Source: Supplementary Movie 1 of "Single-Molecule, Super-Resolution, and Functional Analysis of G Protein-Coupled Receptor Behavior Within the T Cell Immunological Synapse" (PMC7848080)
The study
The authors place primary human CD4+ T cells on supported lipid bilayers that stand in for an antigen-presenting cell, and image how CXCR4 and other G protein-coupled receptors are arranged and move in the contact.

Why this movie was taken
It illustrates the tracking method. A T cell blast expresses CXCR4-HaloTag at low level (about 200–2,000 molecules per cell), labelled with a fluorescent HaloTag ligand so that individual spots can be seen. TIRF microscopy shows only the zone within about 100 nm of the bilayer. The same recording is shown three times: raw images (left, grey), detected spots (centre, magenta circles) and frame-to-frame tracks (right, circles plus coloured lines; the colour code is not stated). The caption does not say whether the bilayer carries ICAM1 alone or ICAM1 plus the activating anti-CD3 Fab'. Frames are 50 ms apart; the printed clock runs from 00:00 to 00:07 (apparently min:s). Scale bar 5 µm.

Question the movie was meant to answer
Can individual CXCR4 spots be detected and followed over time at the contact, and how do they move?

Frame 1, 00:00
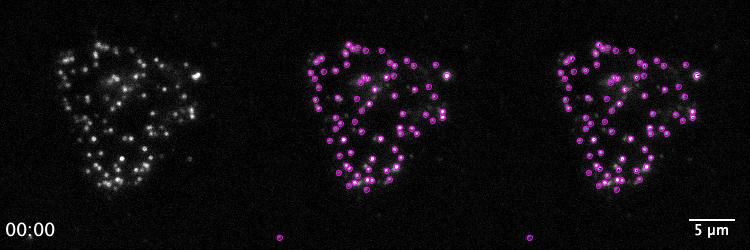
A living human CD4+ T cell blast is spread on a supported bilayer that stands in for an antigen-presenting cell, with CXCR4 lying in the membrane that faces it. CXCR4 is a seven-pass receptor that couples mainly to Gi proteins when it binds the chemokine CXCL12. It guides migration and, in other work, is reported to be recruited to the synapse and to support T cell activation. Its movement can reveal whether receptors diffuse freely or are held back by cortical actin, membrane compartments, clustering or endocytic structures. Low expression keeps receptors far enough apart to follow individually every 50 ms.

At this instant the T cell has already formed a broad, roughly triangular contact about 15 µm across. Dozens of separate CXCR4 spots occupy it, with no single central cluster; they crowd at the narrow end and along parts of the edge, leaving sparser patches between. Most may be single receptors, while the brightest, at one margin, could hold several. Fainter haze inside the contact is possibly receptor on vesicles or membrane slightly farther from the bilayer. The lone detection well outside the cell is probably stray dye or noise. The asymmetric outline cannot distinguish adhesion or crawling from activation, and mobility cannot be judged until positions are linked over time.

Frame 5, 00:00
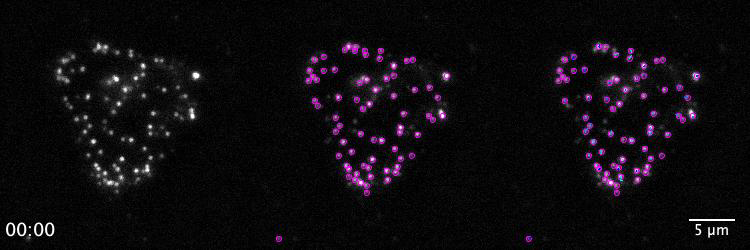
Over roughly 0.2 s, most CXCR4 spots stay close to where they started, while a minority shift more. Many receptors, including several around the central haze, keep nearly the same position from frame to frame, and most linked paths still fit inside their roughly 0.6 µm markers. A few near the narrow end and along one flank make longer, irregular steps without a shared direction. The cell outline barely changes, so these are probably receptors moving within the membrane rather than the whole cell dragging them.

The slow receptors may be held by cortical actin, endocytic structures or molecular partners. Slow free diffusion could look the same: at 0.1 µm²/s a receptor would cover only about 0.3 µm in this time. Some spots also drop in and out of detection, so the fastest receptors may be missed.

The spot outside the cell persists in every frame, which makes stuck dye or debris likelier than random noise.

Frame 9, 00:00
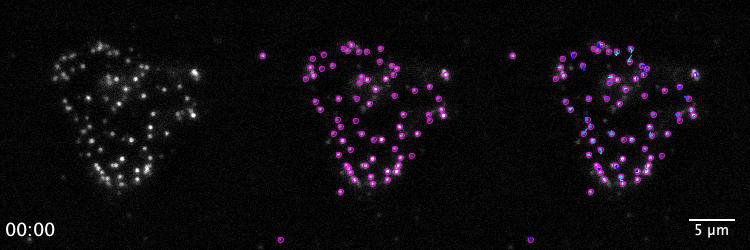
Over the next 0.2 s, CXCR4 looks increasingly like a mix of slow and mobile receptors. Several receptors around the central haze and in the lower contact stay within roughly 0.1 µm of their starting point, whereas free diffusion at 0.1 µm²/s would typically carry them about 0.3 µm. One could linger by chance, but several doing so favours slower movement or confinement, without separating actin corrals from endocytic pits or partner binding.

Other receptors wander: one near the narrow end keeps a short, folded path, as expected for diffusion rather than directed transport. At the upper edge, an elongated spot opens into two receptors. One stays put while the other moves away by about 0.3 to 0.4 µm per frame, nearly 1 µm in all, and then slows. Each step can be followed, so this is a mobile receptor leaving a still neighbour and not just a mistaken link. A shorter path on one flank also lies beside a neighbour and could still be a mistaken identity.

Receptors still drop in and out of detection in crowded margins, probably through overlap, dim signal or movement out of the TIRF zone. The T cell's footprint holds steady, with no visible flow of CXCR4 toward a centre.

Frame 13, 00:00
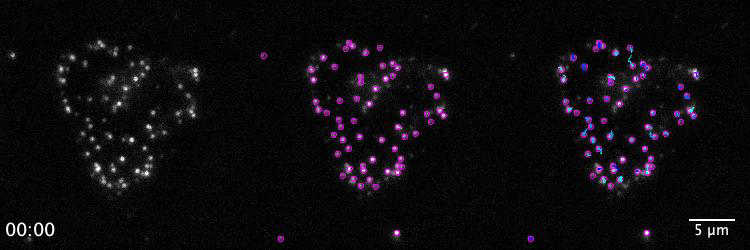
CXCR4 still behaves as a mixture, and the slow group now persists. Three bright spots, one beside the central haze and two in the lower contact, stay within about 0.1 µm for this 0.2 s, while a receptor on the lower flank and the one on the long upper-edge path drift about 0.4 to 0.6 µm. The upper-edge receptor now moves in smaller steps of 0.1 to 0.2 µm, so its earlier fast run was brief, as random diffusion allows. Another receptor near the upper margin strays about 0.3 µm and returns, as confinement would produce, though chance could too.

That bright spots are among the stillest could mean clustered receptors anchored to actin or an endocytic site, but slow molecules also blur less and look brighter.

At the lower margin, detections vanish while their light remains, so those receptors have not left the contact. Brief spots off the cell, including a bright new one, are probably dye or debris landing on the bilayer. The footprint holds steady.

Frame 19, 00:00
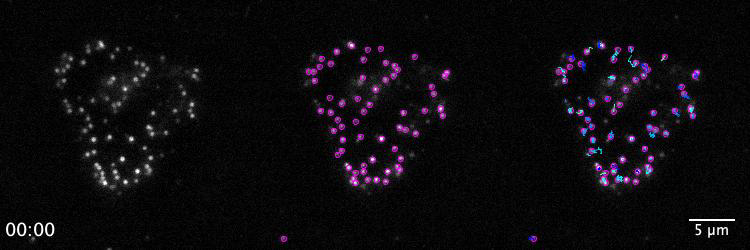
Some CXCR4 molecules now behave clearly differently from others. Over this 0.3 s, the bright spots in the middle and lower contact stay almost fixed while a receptor on the lower left flank wanders toward a slower neighbour, roughly halving their separation to about 0.6 µm. That is compatible with ordinary diffusion bringing receptors together and is no evidence that they bind.

Just below the central haze, one apparent bright spot is resolved into two detections about 0.6 µm apart, and one is then linked across a similar distance in a single 50 ms frame. This could be a fast receptor, or a nearby dim one taken for it; the detection may previously have missed the second receptor. Brightness and stillness therefore need not mean a stable cluster.

The persistent spot below the cell creeps by about 0.3 µm, so it may be loosely held or mobile on the bilayer rather than firmly stuck. The bright newcomer off the cell disappears, through detachment or bleaching. The T cell's footprint is unchanged, with no shared CXCR4 flow.

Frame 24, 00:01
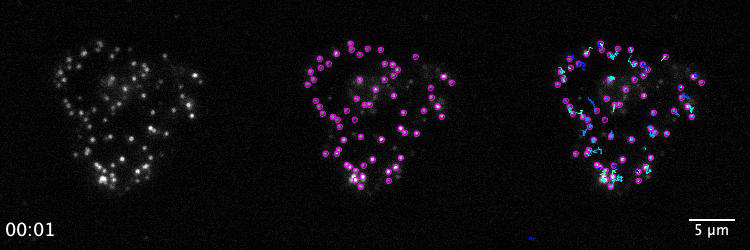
CXCR4 keeps its mix of still and mobile molecules as the cell's first second ends. One receptor in the left half of the contact runs about 0.8 µm inward in a fairly straight path over 0.25 s, while many neighbours stay within their markers. Random diffusion can produce such a run, and no other receptors share its direction, so transport is not implied.

Receptors also become detectable where the contact was sparse, including two in the interior that then stay nearly still for about 0.1 to 0.2 s. They may have come closer to the bilayer, recovered from a dark dye state or crossed the detection threshold; fusion of a vesicle is possible but not shown.

At the narrow end, several receptors merge into a brighter patch, probably crowding beyond what can be resolved, so links there are least reliable. The flank pair stays close without proving binding. The persistent off-cell spot disappears, by bleaching or detachment.

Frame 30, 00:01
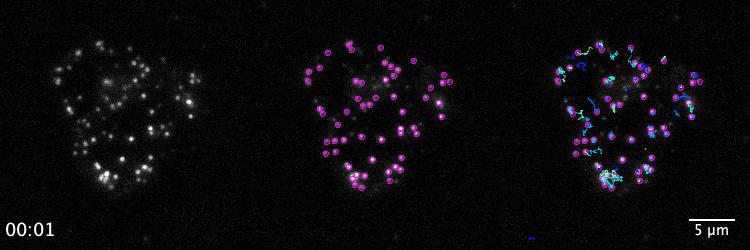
CXCR4 encounters are now seen to be brief. Two receptors on the lower left flank, probably the pair that drew together earlier, merge for one frame and then part to about 1.2 µm within 0.3 s, as a chance meeting would. At the opposite margin, a bright spot elongates and resolves into two detections about 0.8 µm apart, so it probably held more than one receptor, perhaps only overlapping.

Just below the central haze, one receptor strays about 0.9 µm and returns beside a neighbour that hardly moves. Different mobilities can therefore coexist in adjacent membrane; the return fits a weak barrier or chance.

Most of a short chain of receptors to the right of the haze stays in place, as do the bright lower spots, supporting persistent slowing. One steady receptor dims and vanishes within about 0.1 s, by bleaching, blinking or leaving the TIRF zone; internalisation cannot be inferred. The footprint holds steady.

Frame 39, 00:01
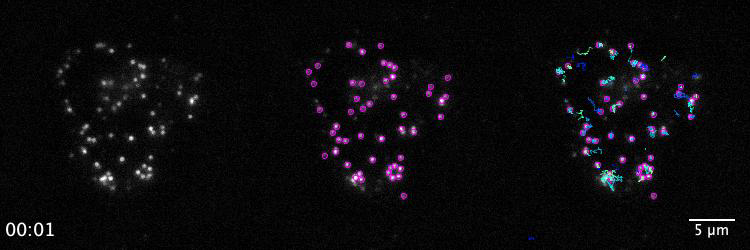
CXCR4 molecules rearrange locally while anchored neighbours stay put. Near the narrow end, four to five scattered receptors become six around a dark gap, in a ring about 1.3 µm across, over roughly 0.4 s. The ring builds from existing receptors shifting by fractions of a micrometre and at least one more becoming detectable, so it is not one cluster moving. A small patch that excludes receptors, such as an actin-rich focus or membrane lifted from the bilayer, could produce it, but neither is labelled and chance could too; whether the gap lasts is the test.

On the left flank, two short rows of receptors loosen and re-form in new positions, as mobile molecules would. Between these sites, three receptors in the lower interior stay within about 0.1 µm, where free diffusion at 0.1 µm²/s would typically give 0.4 µm. This strengthens the case for slowing or confinement, though not its cause. To the right of them, two receptors close from about 0.7 µm to near the resolution limit, which does not show binding. The footprint is steady.

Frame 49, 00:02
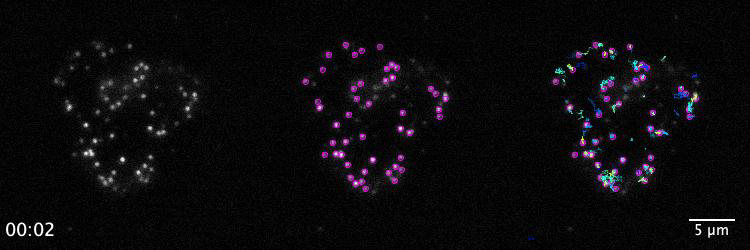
One of the steadiest CXCR4 spots in the lower interior stays bright and almost motionless, then vanishes within about 0.1 s and does not return. Such abrupt loss fits one HaloTag dye bleaching, weakening the idea that bright, still spots must be clusters; a long blink or rapid exit from the TIRF zone remains possible. A neighbour just below stays within about 0.1 µm, so restraint can outlast the whole 0.4 s.

The ring near the narrow end loosens, from six detected receptors to four. Its dark centre stays open, compatible with a small excluding patch, but its changing membership argues against a fixed assembly. Beside it, the bright crowded patch spreads into about five resolved receptors, as overlap of mobile molecules would.

To the upper right, a receptor shuttles between two neighbours about 1.5 µm apart, then becomes unresolved from the farther one. On the left flank, another approaches a bright, still receptor and stays about 0.6 µm away, too far to be direct binding. The footprint holds steady.

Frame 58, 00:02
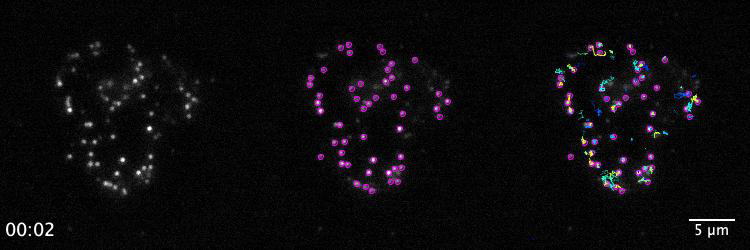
CXCR4 in the middle of the T cell contact keeps a fixed arrangement while receptors at the margins rearrange. An arc of about six beside and below the central haze barely changes; most stay within roughly 0.1 to 0.2 µm over 0.4 s, whereas free diffusion at 0.1 µm²/s would typically give 0.4 µm. So many staying put strengthens the case for local restraint, perhaps by cortical actin or endocytic sites near the haze, neither of which is labelled.

On the left margin, a bright elongated spot opens into a row of three receptors about 1.6 µm long, so its brightness was at least partly overlap.

The ring near the narrow end persists, but one receptor is detected inside it for a single frame, so any excluding patch is leaky.

To the right of the lower interior, a dim spot separates into two that then fade, while their bright neighbour stays. Bleaching, blinking or leaving the TIRF zone could explain this; merging with the neighbour is less certain.

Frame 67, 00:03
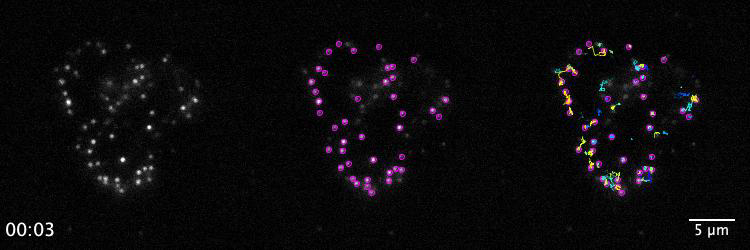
CXCR4 mobility is starting to look less tied to brightness. One bright receptor in the lower contact drifts about 0.7 µm toward the margin in 0.4 s, while two other bright receptors, just above it and to its upper right, hardly move. Its fairly steady path could be ordinary diffusion; no neighbours share its direction, so transport is not implied.

On the left flank, an elongated spot resolves into two receptors that separate to about 1.1 µm, another overlap without lasting association. At the upper left margin, a receptor covers roughly 1.3 µm while turning inward, stopping about 1 µm from a slower one.

The arc below the central haze stays fixed for most of the interval, supporting local restraint. Most of its detections then drop out in the last frame, but faint light remains at the same places, so those receptors have probably dimmed below threshold and have not moved away or been internalised. The T cell's footprint is steady.

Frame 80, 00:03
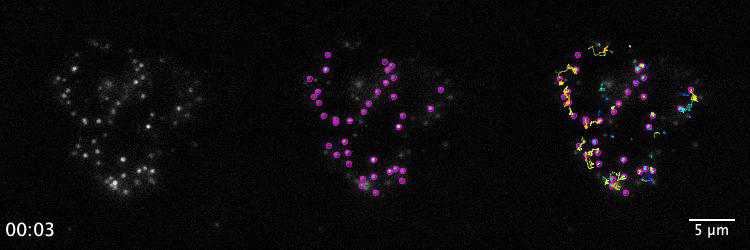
CXCR4 restraint is very local. On the lower left flank one receptor stays within about 0.1 µm for this roughly 0.6 s, while a neighbour that starts about 0.8 µm away wanders about 1.4 µm along the flank. At least six others, including the two bright spots in the lower interior and two of a trio near the lower right margin, also hold position, where free diffusion at 0.1 µm²/s would typically give 0.5 µm. Small anchoring sites or partners fit this better than one uniformly stiff membrane, though none is labelled.

Below the central haze, detections return, one at its former position, supporting the earlier reading that it had only dimmed. At the right margin, two receptors that had merged into one bright spot for about 0.3 s part again to more than 1 µm, each dimmer than the pair, so their meeting was brief. Several receptors at the upper margin drop below detection although faint light remains, perhaps because the edge lifted slightly or the dyes dimmed.

At the narrow end, receptors crowd again into a bright patch that cannot be resolved. The footprint holds steady, with no inward flow.

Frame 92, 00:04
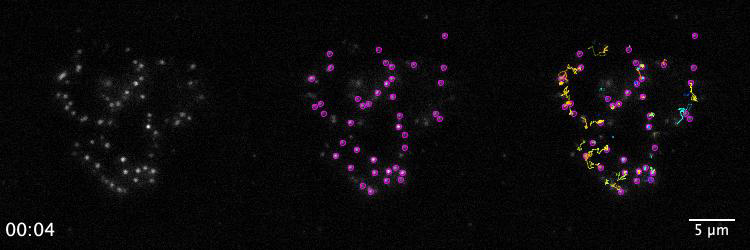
CXCR4 is most strongly restrained along the chain beside the haze, while receptors at the T cell's margins keep rearranging. At least four chain members stay within about 0.1 µm for this roughly 0.6 s, when free diffusion at 0.1 µm²/s would typically give 0.5 µm. Their shared alignment over nearly 5 µm may follow an unlabelled cortical actin structure or membrane fold. Two bright interior receptors hold just as still. One of these, and one chain member, have stayed within about 0.1 µm since the recording began, more than 4 s, when free diffusion would typically give over 1 µm; this is much stronger evidence for anchoring than any half-second stay. In the trio near the lower right margin, two members hold within 0.1 µm and the third within 0.2 µm.

Mobile receptors share the same contact: one on the lower left flank drifts about 1.2 µm inward while a neighbour roughly as far away shifts only about 0.2 µm.

At the narrow end, the bright patch gives way within about 0.2 s to fewer, dimmer receptors strung along the edge. Dispersal of a transient crowd fits, as nearby receptors become detectable, but bleaching or exit from the TIRF zone could contribute. The footprint is steady.

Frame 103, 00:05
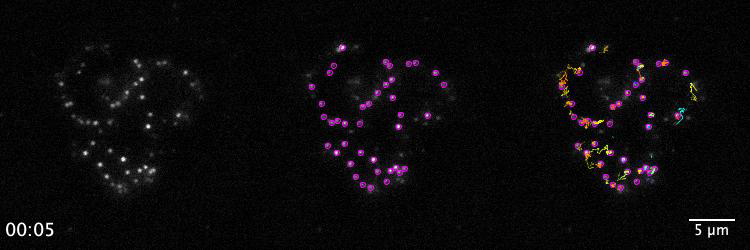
CXCR4 on the lower left side of the haze fills out a row along a boundary-like arc. Light marks about four receptors there at the start, though only one or two are detected; over roughly 0.5 s four to five become detected, spread over about 4 µm and continuing the receptors of the left flank. Overlapping receptors separate, dim ones cross the threshold, and probably one or two more join. The members keep jostling, so this is not a fixed chain. The T cell may have a membrane fold or the edge of a close-contact zone here, with receptors moving along it, but no membrane or actin marker tests this.

The chain on the opposite side of the haze and the two bright interior receptors still hold within about 0.1 µm, and the longest-held of them have now done so for about 5 s. In the trio near the lower right margin, two members also stay within about 0.1 µm; only the third shifts, by up to about 0.2 µm, as a fourth detection joins beside it. Restraint therefore differs even between close neighbours.

A bright spot appears at the upper left margin only at the end; vesicle fusion, edge touchdown or dye recovery could explain it. The overall footprint is steady.

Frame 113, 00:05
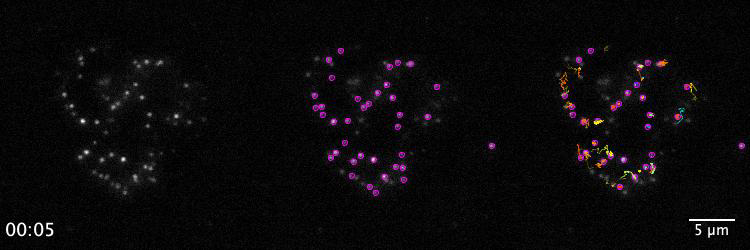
CXCR4 keeps its anchored group while the row on the lower left side of the haze thins. Detections in the row fall from five to one within about 0.2 s and recover to two or three, but light persists at about four places along it, so most of the loss is dimming below detection rather than departure. A row of jostling receptors therefore remains, and a membrane boundary there is neither shown nor excluded. Four chain members and one bright interior receptor remain within about 0.1 µm, strengthening the case for restraint.

The other bright interior spot loses about two thirds of its light within 0.1 s without moving, then stays dim. One of two labels held at the same site may have bleached. However, a slightly brighter still spot vanished completely in a single frame earlier, as one dye would, so a single receptor entering a dimmer dye state or shifting slightly from the bilayer fits as well.

The crowd near the lower right margin thins as detections spread or fade, while one member holds its place. The sudden spot at the upper left margin loses half its light within one frame and fades over about 0.2 s, so it gives little support for lasting receptor delivery. The footprint is steady.

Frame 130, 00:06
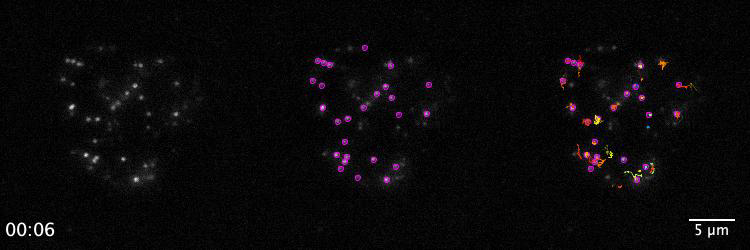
CXCR4 receptors now come close enough to add up their light. On the left flank, a resolved pair about 0.65 µm apart becomes one brighter spot, and near the lower right margin a second pair does the same within this roughly 0.8 s. Neither has reopened by the end, so dimerisation is possible, but earlier overlaps did separate.

On the lower left flank, about five receptors spread over 3 µm give way to a group of four within about 1.5 µm, which jostles for 0.4 s. The T cell may have a local trap or adhesion-linked patch here, but chance crowding would also fit.

The chain beside the haze and one bright interior receptor stay within about 0.2 µm, where free diffusion at 0.1 µm²/s would typically give nearly 0.6 µm. The still receptor in the right interior that had dimmed earlier now slips below detection, but faint light remains at its place, so it has not left the contact. Detections on the cell fall from about 36 to 26; merging, dimming and bleaching probably contribute, and with the lower margin fading, slight edge lifting is possible.

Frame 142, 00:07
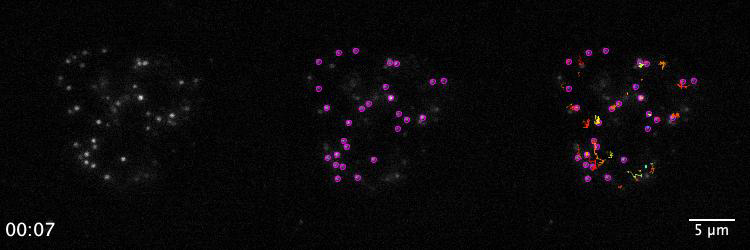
CXCR4 encounters again prove reversible. The left-flank pair that had merged into one bright spot stretches and reopens to about 0.8 µm, which weakens the earlier suggestion of dimerisation there. Near the upper margin, a receptor spot brightens and then resolves into two or three, as passing molecules would.

The lower left group neither dissolves nor condenses. Two members stay within about 0.2 µm for this roughly 0.6 s while others move around them. Separate anchors amid mobile receptors fit better than one tight trap.

Three chain members beside the haze, two beneath it and a lower interior receptor also hold still, where free diffusion would typically give 0.5 µm. A fourth chain receptor disappears in place within 0.1 s, as does the bright spot at the lower margin. Such abrupt, complete losses make bleaching likely, though the general fading of that margin also fits local lifting.

The dim receptor in the right interior is detected again at the place where its faint light had persisted, so it had only hovered near the detection limit and stayed put throughout. Overall, the footprint holds and no inward flow of CXCR4 appears.

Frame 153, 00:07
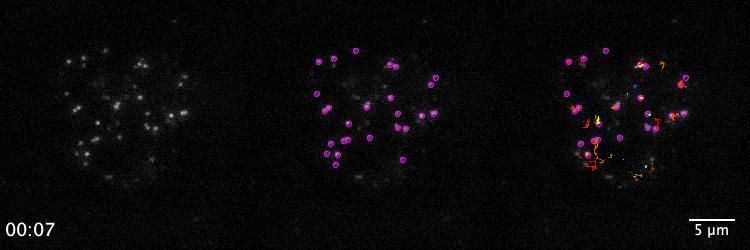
CXCR4 restraint again proves local. In the right interior, one receptor shifts about 1 µm over roughly 0.5 s, about 0.6 µm of it within 0.1 s. It then settles some 0.9 µm from a receptor that barely moves. The stop could be capture by an anchoring site, though chance would look similar.

The stiller group also loosens. The two receptors beneath the haze close from about 0.9 µm to one unresolved spot, so they are not rigidly held, and binding is not shown. One chain receptor beside them still holds within about 0.1 µm.

The long-lived lower interior receptor dims in place and then disappears, probably by bleaching, although the lower margin is fading too and slight lifting remains possible. The lower left group thins, with one member staying put. A bright spot at that margin lasts only about 0.1 s; similar brief light appears off the cell, favouring passing dye or debris over receptor delivery.

The footprint holds, with no inward flow.

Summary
CXCR4 is a Gi-coupled chemokine receptor that diffuses in the T cell membrane, where cortical actin, endocytic sites or partner proteins can slow it. From 00:00 to 00:07, this T cell kept a broad contact on the bilayer, with scattered CXCR4 and no net inward flow or central cluster. Two behaviours coexisted throughout. Some receptors beside the central haze and in the lower interior stayed within about 0.1 µm, two of them for about 7 s. Others, mostly near the margins, wandered 0.4 to 1.4 µm in about half a second without a shared direction. Encounters were mostly reversible: pairs met and parted at 00:01 and 00:03, and a left-flank pair merged at 00:06 and reopened at 00:07. Stillness did not go with brightness, so still receptors need not be clusters. Detected receptors fell from roughly 75 to fewer than 30, and the cell's total light to about a third. Bleaching probably explains most of this, as many spots vanished abruptly in place; slight lifting may have contributed at the lower margin, which faded fastest in the last second.

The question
The movie answers it largely. Individual CXCR4 spots can clearly be detected and many followed, from the first linked paths at 00:00 to the last frames. Movement is mixed. The mobile receptors spread as free diffusion predicts, at about 0.12 µm²/s, whereas the still ones move at about 0.005 µm²/s. Other work, with a different tag and slower imaging, reports a median of 0.017 µm²/s for mobile CXCR4 in Jurkat T cells, with about 17% immobile (PMC9315926). Even at that slower rate, a receptor would typically cover about 0.7 µm in 7 s, so the longest stays support real restraint, while half-second stays alone do not. Crowding at the narrow end, dropouts and mistaken links bias the tracks, and a spot may hold several receptors. The movie cannot identify the restraint, or tell activation from adhesion, since the bilayer is unspecified. The study's companion recordings show still and mobile receptors on both resting and activating bilayers, so mobility in one cell does not settle it.

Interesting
First, several still receptors beside the haze align over nearly 5 µm (00:04 to 00:05), and one has stayed within about 0.1 µm since 00:00. They may follow an actin structure or membrane fold. I am confident of the stillness, but not of the cause. Imaging CXCR4 with an actin reporter and a membrane dye, then depolymerising actin, would test this.

Second, mobile receptors leave parts of the interior empty. In the first 2.5 s the gaps, including one in the upper left interior, are no larger than chance would leave. From about 00:02 to 00:05 a gap above the lower interior grows to about 4 µm across, larger than random placement of the same tracks would leave. Membrane lifted from the bilayer, or a zone excluding CXCR4, could explain this. I am moderately confident, because falling receptor numbers also enlarge gaps. Interference reflection imaging would show membrane distance, and a neutral labelled membrane protein would test selective exclusion.

Third, a still interior spot loses about two thirds of its light at 00:05 without moving and stays dim to the end. Two receptors may share that site, perhaps an oligomer or endocytic pit. My confidence is low, since a slightly brighter spot vanished in a single step at 00:02 and a dye fluctuation looks similar. Counting bleaching steps, two-colour labelling and a clathrin marker would help.

